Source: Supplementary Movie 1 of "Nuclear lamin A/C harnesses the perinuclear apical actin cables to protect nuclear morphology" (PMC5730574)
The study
The authors grow mouse embryonic fibroblasts on a thin, deformable, collagen-coated silicone (PDMS) film, stretch the film cyclically in one direction with a vacuum-driven device, and examine how the cytoskeleton and the nucleus respond, with and without the nuclear lamina protein lamin A/C.

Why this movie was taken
It belongs to the first tests of the stretching device, checking whether mechanical stimulation reaches the cells. The fibroblasts (no mutation or drug is mentioned) are transfected with EGFP-LifeAct, which labels filamentous actin (green). Stretching is uniaxial, 8% strain at 1 Hz. Live confocal imaging, single panel. The description says one frame every 2 min for 1 h, but the file has 40 frames, so exact timing is unsure. No clock or stretch direction is visible in the two frames supplied. The first and last frames show differently arranged cells, so it is unsure whether one field is followed throughout. The white scale bar's length is not stated.

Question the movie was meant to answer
What happens to the orientation of the cells and to their actin cytoskeleton during cyclic stretching of the substrate?

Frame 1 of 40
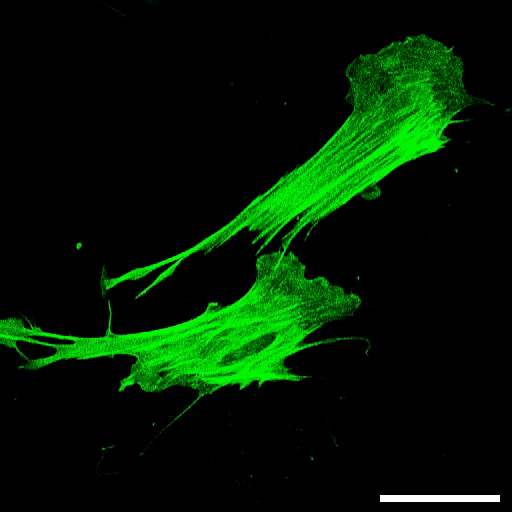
These mouse fibroblasts grip the collagen-coated film through integrin adhesions, and stress fibres, contractile bundles of actin and myosin II, pull between those adhesions. LifeAct reports only the filamentous actin; myosin, adhesions and lamin are unlabelled. In fibroblasts generally, tension in this network also reaches the nucleus through linker proteins and the lamina. Cyclic stretch at 1 Hz repeatedly loads each bundle faster than it can remodel. In other work, such loading destabilises fibres along the stretch axis and favours those nearly perpendicular to it, where length changes least (endothelial cells and model, PMC2656616). The movie asks whether that happens here.

At the start, both cells are well spread and already polarised. The upper cell carries dense, parallel stress fibres along its long axis, from a broad lamella with a finer actin meshwork to a narrow, forked tail, probably its rear. Spikes of actin along its flank probably end at adhesions or are retraction fibres left as the edge withdrew. In the lower cell, bundles run past a narrow, oval, actin-poor region, perhaps the nucleus but possibly only a gap between bundles, and its lamella lies close to its neighbour. The main bundles of the two cells differ by only about 15°, each set following its own cell's axis. With the stretch direction unknown, neither can yet be called aligned or misaligned to strain.

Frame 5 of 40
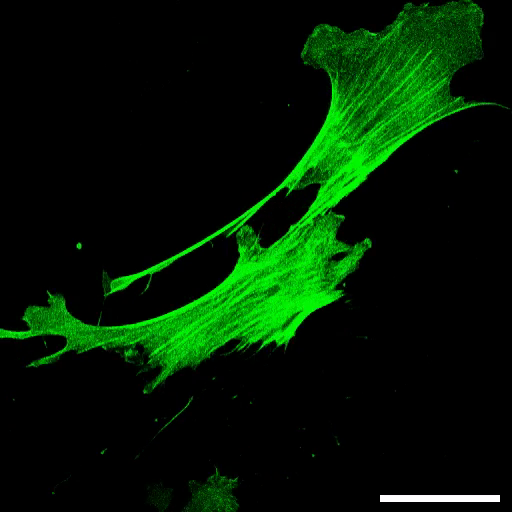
Both fibroblasts are remodelling their actin while they move, and the lower cell's stress fibres are turning. They ran fairly flat along its tail axis and now slope about 12° more steeply, while the upper cell's bundles steepen by about half as much, so the two sets draw closer. The rotation builds over successive frames as the lower cell's margin withdraws into actin-rich spikes and its front pushes up against its neighbour. Bundles could be dissolving and reassembling between new adhesions, or apparently intact ones could be rotating and fusing, as reported in stretched EGFP-LifeAct fibroblasts (PMC3151273); 2-min frames do not separate these. The turn fits stretch-driven realignment, but migration and cell contact could also do it, and the strain axis is unknown.

The upper cell's lamella advances and widens, probably by branched actin polymerisation, and distinct stress fibres now reach into it. The shorter prong of its forked tail lets go and curls up, while the longer tip stays anchored and the tail thins to a taut cable beside a widening gap, supporting the earlier front-to-rear reading. A strand left detached below the lower cell supports retraction fibres there. The lower cell's tail also grows a new lamella, so its polarity is not fixed.

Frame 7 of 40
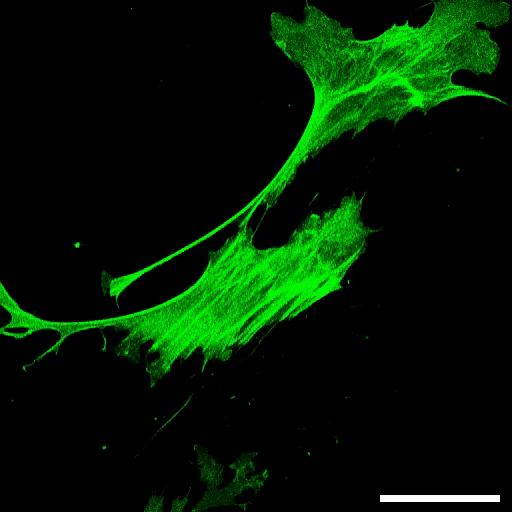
The upper fibroblast has lost one of its two remaining rear anchors. The broad part of its rear lying against the lower cell was already thinning as the gap beside it widened, and then it pulled free within one frame interval, leaving faint strands, probably retraction fibres, along its path. Fast withdrawal after slow thinning fits adhesion failure under actomyosin tension. The straight stress fibres give way to a curved bundle ending in a dense actin knot, probably because bundles without a rear anchor shorten and condense. The tail tip still holds, and the lamella splits into two spreading lobes. This loss of parallel order therefore need not be a direct response to strain axis.

The lower cell, now joined to its neighbour's tail only by a small side lamella, keeps its front, and its stress fibres turn a few degrees steeper still and stay uniformly parallel. They have not relaxed in this first interval after release, but that is too short to exclude contact as a factor. Its tail lamella was transient, withdrawing into branched strands.

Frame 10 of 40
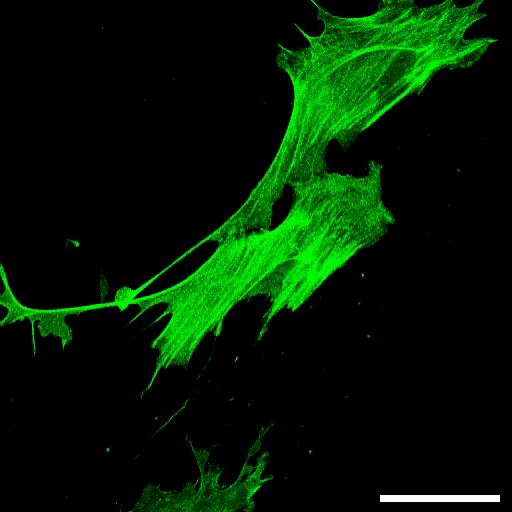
The upper fibroblast is rebuilding parallel stress fibres, so the curved bundle and dense actin knot were a passing state. The knot is already dispersing a frame later; straight bundles then fill the body, and an arc forms over an actin-poor oval, probably the nucleus. Meanwhile both lamellar lobes draw back, leaving concave edges between pointed tips, as expected where contractile bundles pull on a few remaining adhesions. New lamella instead spreads along the flank toward the tail, so the earlier front-to-rear reading now looks too fixed.

The tail tip has also left its anchor, abandoning a faint patch of actin, and rounds up against the lower cell's tail. The lower cell's front advances until the two flanks meet again, while its lower margin retracts between two groups of steep bundles, probably held at separate adhesions. The main bundles in both cells now run along similar axes. That is consistent with a shared strain cue, though cell contact and migration remain alternatives.

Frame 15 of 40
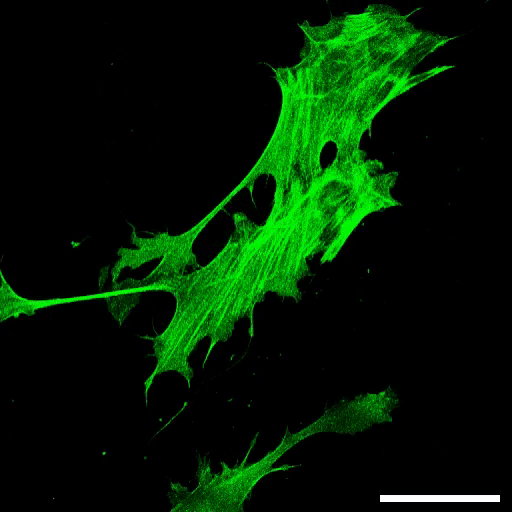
The upper fibroblast replaces its retracting tail with a new protrusion, then puts it under tension. The flank lamella spreads over about three frames into a broad sheet with few bundles, probably pushed out by branched actin assembly, and engulfs the thin tail. Its neck then narrows to a taut actin cable as gaps open beside the lower cell, leaving a ruffled lobe at the end. Meanwhile steep, parallel bundles build up in the body, whose fibres are now about 20° steeper than at frame 10, but the opposite end withdraws abruptly in the last interval and its fibres become disordered. Alignment is therefore regional.

The lower cell's two bundle groups join into one long, straight array, about 13° steeper than before, while its front, where it meets the upper cell, condenses into thick bundles around actin-poor patches. Both bodies' fibres are thus turning the same way and remain within a few degrees of each other.

A third, dimmer fibroblast that has been entering the view extends a long process without touching the others. Its body fibres and process lie some 25–30° or more shallower than its neighbours' bundles, so it does not yet support a shared cue. The lower cell's flat, still-anchored tail is another exception.

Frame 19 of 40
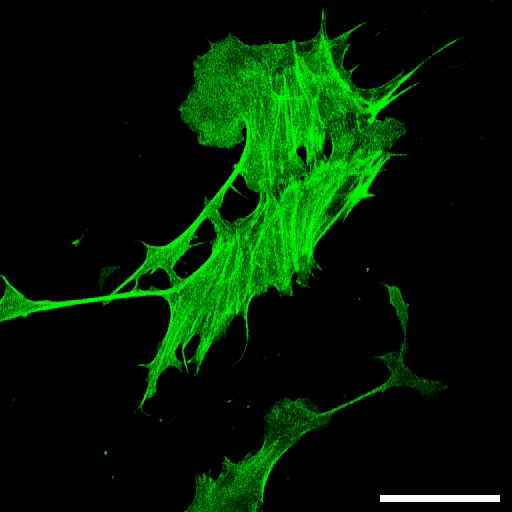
The upper fibroblast's stress fibres turn upright, swinging about 35° in roughly four frames, the fastest turn so far, while its protrusive activity moves to one flank. A small lamella appears at the near corner of its shrinking end and grows over successive frames into a broad fan with few bundles, probably pushed by branched actin assembly. The far corner withdraws, most sharply in the last interval, leaving taut spikes that converge on a dense actin focus, as expected where adhesions resist contraction. Loss of the oblique bundles that ran to that corner probably contributes to the turn, alongside any effect of strain. The fan spreads roughly across the bundles, so stress fibre orientation does not dictate the direction of protrusion.

The lower cell's bundles also turn steeper, by about 13°, and those curving round its actin-poor patch give way to straighter ones. Steep order now spans most of both bodies, consistent with stretch-driven alignment, though the two still touch and the upper cell now leads by more than 20°.

The third fibroblast's process thins to a cable, its tip splits, and new lamella forms at its base. Its process stays shallow as its neighbours' fibres steepen.

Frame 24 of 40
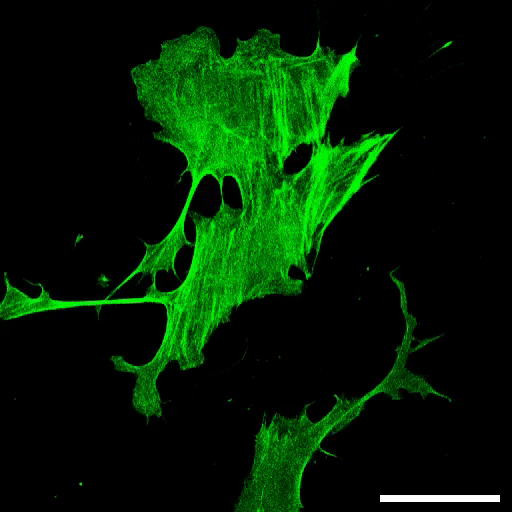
The upper fibroblast completes its turn toward the new flank: it withdraws the old corner while its stress fibres hold their nearly upright orientation. The outermost corner anchor fails first, leaving a short streak of actin behind; the remaining spikes then shorten into a compact stub, probably by actomyosin contraction. The fan briefly pulls in to spikes, then spreads wider, probably as new adhesions stabilise branched actin growth. Its bundles stay sparse, so parallel order remains confined to the body.

The seam with the lower cell opens into a gap, yet fibres on both sides stay steep, so contact at that spot is not what holds them. The lower cell extends a small lamella from its trailing spikes. Its central bundles fade into diffuse actin over several frames, most completely by the last, leaving separate arrays to either side; the side array tapers to a pointed, slanted projection. Alignment is still being remodelled.

The third fibroblast's body, shallow before, now stands steep with faint steep fibres, although its process still slants and more of the body has come into view. That partly restores the case for a shared cue, such as strain, though migration could also turn it.

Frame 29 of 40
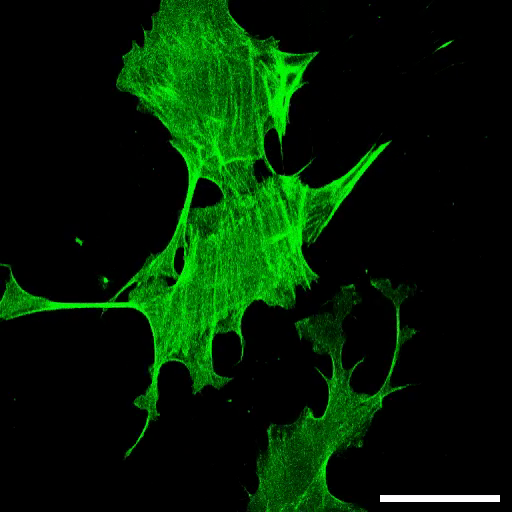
The contact between the two fibroblasts narrows while their bodies keep steep stress fibres. The upper cell pushes a broad lamella out beyond the view, now roughly along its fibres rather than across them. Its old corner sweeps in against the thick bundles beside the seam and joins them in one compact, actin-rich wedge, leaving finer, nearly parallel fibres in the body; fusion of neighbouring bundles is known in stretched fibroblasts (PMC3151273), though here retraction of the corner is enough to bring them together. As the cell's base narrows, short strands span the contact, then a transverse actin bundle forms there, probably contractile. The lower cell meanwhile spreads a thin lamella into one of the gaps between them.

The lower cell's central loss of bundles was temporary: steep fibres partly refill it, some now tilting past their former slant, although one short crosswise bundle persists. Its side projection narrows to a taut, still-slanted process and its trailing lamella thins into a tail, so anchorage probably still sets local direction.

The third fibroblast sends up a new steep lobe that thins at its neck, and its process straightens upright. No contact guides it, but protrusions elsewhere ignore fibre direction, and a diagonal fibre remains in its body, so this is weak support for a shared cue.

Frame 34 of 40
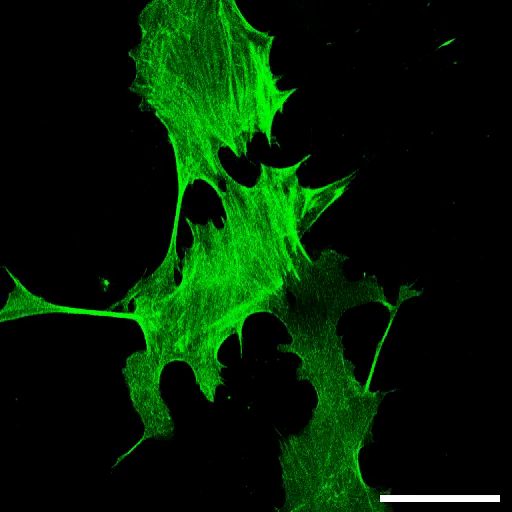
The contact between the two fibroblasts fails strand by strand, shrinking to less than half its width and leaving a narrow bridge and the taut side cable. The transverse bundle there fades before the gaps open, so it did not act as a lasting contractile band. Actin strands stretch between the bodies and then part, probably as adhesions release under actomyosin tension. Through this the upper cell's fibres become more uniformly parallel, now leaning slightly past upright, so loss of contact does not weaken its order.

In the lower cell, many fibres also lean past upright and the short crosswise bundle fades, but a thick oblique bundle assembles along its withdrawing trailing margin, so its overall order falls. Its slanted process also begins to retract, probably as its tip anchor slips. Local edge tension thus still competes with any shared cue.

The third fibroblast's narrow-necked lobe fills out into a broad, bundle-poor lamella that reaches the lower cell, probably by branched actin growth. Its diagonal fibre fades while fine steep ones remain. Its process, upright before, slants again, weakening that support for alignment, and with contact made it is no longer an independent comparison.

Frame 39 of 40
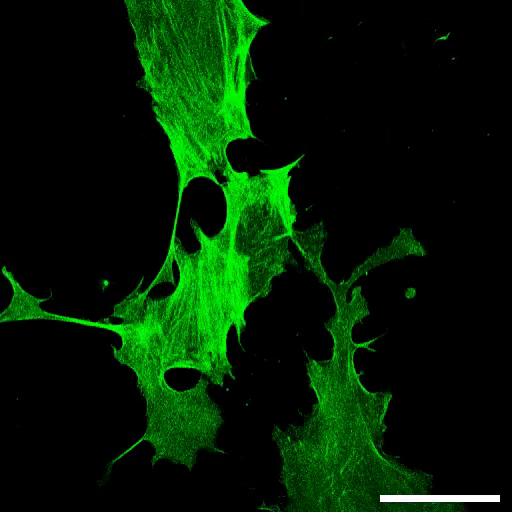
The lower fibroblast dismantles its thick oblique bundle within about two frames, while steep, nearly upright fibres strengthen beside it and its body regains parallel order. Selective loss of an off-axis bundle fits stretch-driven realignment, but release of edge tension could do the same, since that margin moves too. Alignment still varies locally: its flank toward the third cell becomes actin-poor with short oblique strands. Its slanted process retracts fully, while its trailing lamella spreads into a bundle-poor fan and closes round a gap.

The bridge and side cable to the upper cell hold: the bridge thins further at first, then thickens again, and parallel fibres persist in the narrowing upper cell.

The third fibroblast's lamella collapses abruptly at its base to a thin neck, and its contact part then shrinks to strands that still tether it to its neighbour, before the neck thickens again. Its long process breaks, probably under tension, leaving a rounded fragment.

Steep fibres now dominate both bundle-rich bodies despite divergent protrusions; the third cell's fibres are too sparse to count. That supports a shared strain cue, but without the stretch axis or an unstretched control it remains unproven.

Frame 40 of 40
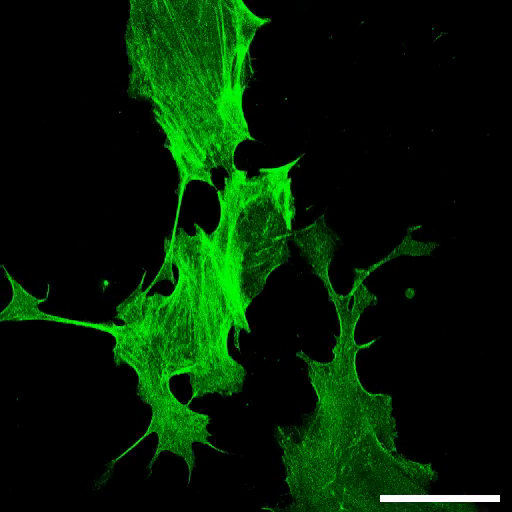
The lower fibroblast exchanges one protrusion for another in a single interval while its stress fibres stay steep. Its trailing fan, already spiky at its rim, loses about a fifth of its area and draws in to concave edges between anchored spikes, probably as actomyosin contraction pulls against the remaining adhesions, and the join round the gap thins to a strand. Beside that gap, and into the space below the upper cell, it spreads new bundle-poor lamella. Its densest bundles now lean past upright and converge on its flank, but oblique strands persist in the actin-poor region.

The third fibroblast's contact lamella partly refills, so its collapse was not final; its fibres remain sparse, with an oblique strand persisting. The upper cell keeps long, parallel bundles as a hole in its bridge widens.

Over the movie, the main fibres of the two bundle-rich bodies turn in the same sense by roughly 60–65° and end broadly co-aligned, within about 10–15° of each other, while protrusions keep changing direction. That is consistent with strain-guided actin remodelling but not proof of it.

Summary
These fibroblasts pull on the collagen-coated film through actomyosin stress fibres anchored at adhesions, while branched actin probably drives their lamellae. LifeAct shows only the filamentous actin. The 2-min interval would put frame 40 at about 78 min, longer than the stated hour, so times are approximate.

At frame 1 the upper cell's fibres lie about 40° above horizontal and the lower cell's about 24°. By frame 10 (~18 min) both sets share a diagonal of 44–48°, mostly because the lower cell's fibres turned; the upper cell meanwhile lost its tail anchors and its parallel order briefly collapsed. Between frames 15 and 19 (~28–36 min) the upper cell's fibres swing upright, with the lower cell's following to about 75°. By frames 34–40 (~66–78 min) the lower cell's fibres are upright on average and the upper cell's lean about 10–15° past it; a thick oblique bundle formed in the lower cell has been dismantled. Whether bundles turn over or rotate intact cannot be settled at this frame rate. Protrusions change direction throughout, and the two cells stay joined by a bridge and a side cable. A third cell enters with few fibres.

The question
The movie answers this partly. Both bundle-rich cells turn their main stress fibres by about 60–65° in the same sense, from different diagonals (frame 1) through a shared diagonal (frame 10) to a nearly upright common axis (frames 34 and 40). Their bodies also become more upright, the upper one most clearly; the lower cell's outline turns only about 40°, behind its fibres, and cell shape lagging actin is known in stretched fibroblasts (PMC3241701). One field is followed: debris on the film stays put apart from slight drift, and no frame is repeated or spliced.

The authors' description says actin reorganises perpendicular to the stretch, which would put the stretch roughly horizontal here. EGFP-LifeAct fibroblasts stretched 8%, at 4 Hz, likewise turned their fibres from about 35° to 67° from the stretch axis within 90 min (PMC3151273). But the movie does not show the axis, there is no unstretched control, and only two cells with many fibres are seen, often in contact. Migration, contact and edge tension remain alternatives. The third cell supports alignment only weakly.

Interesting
Protrusion is uncoupled from stress fibre direction. The upper cell's fan spreads across its fibres at frame 19, then roughly along them later. Strain may orient contractile bundles without steering branched actin. I am fairly sure of the observation, less of the cause. Image Arp2/3 with LifeAct, and inhibit Arp2/3 or ROCK, with and without stretch.

The lower cell's anchored tail stays nearly flat while its body fibres turn upright. Stable adhesions may shield a tense process from realignment. The persistence is clear; the mechanism is a guess. Image paxillin turnover there, and cut the tail by laser to see whether its actin reorients.

The third cell remains sparsely bundled and poorly ordered. Low contractility may weaken the strain response, or weaker LifeAct expression may hide its fibres, so confidence is low. Stain phalloidin and phosphorylated myosin after stretch, and correlate alignment with both and with LifeAct level across many isolated cells.

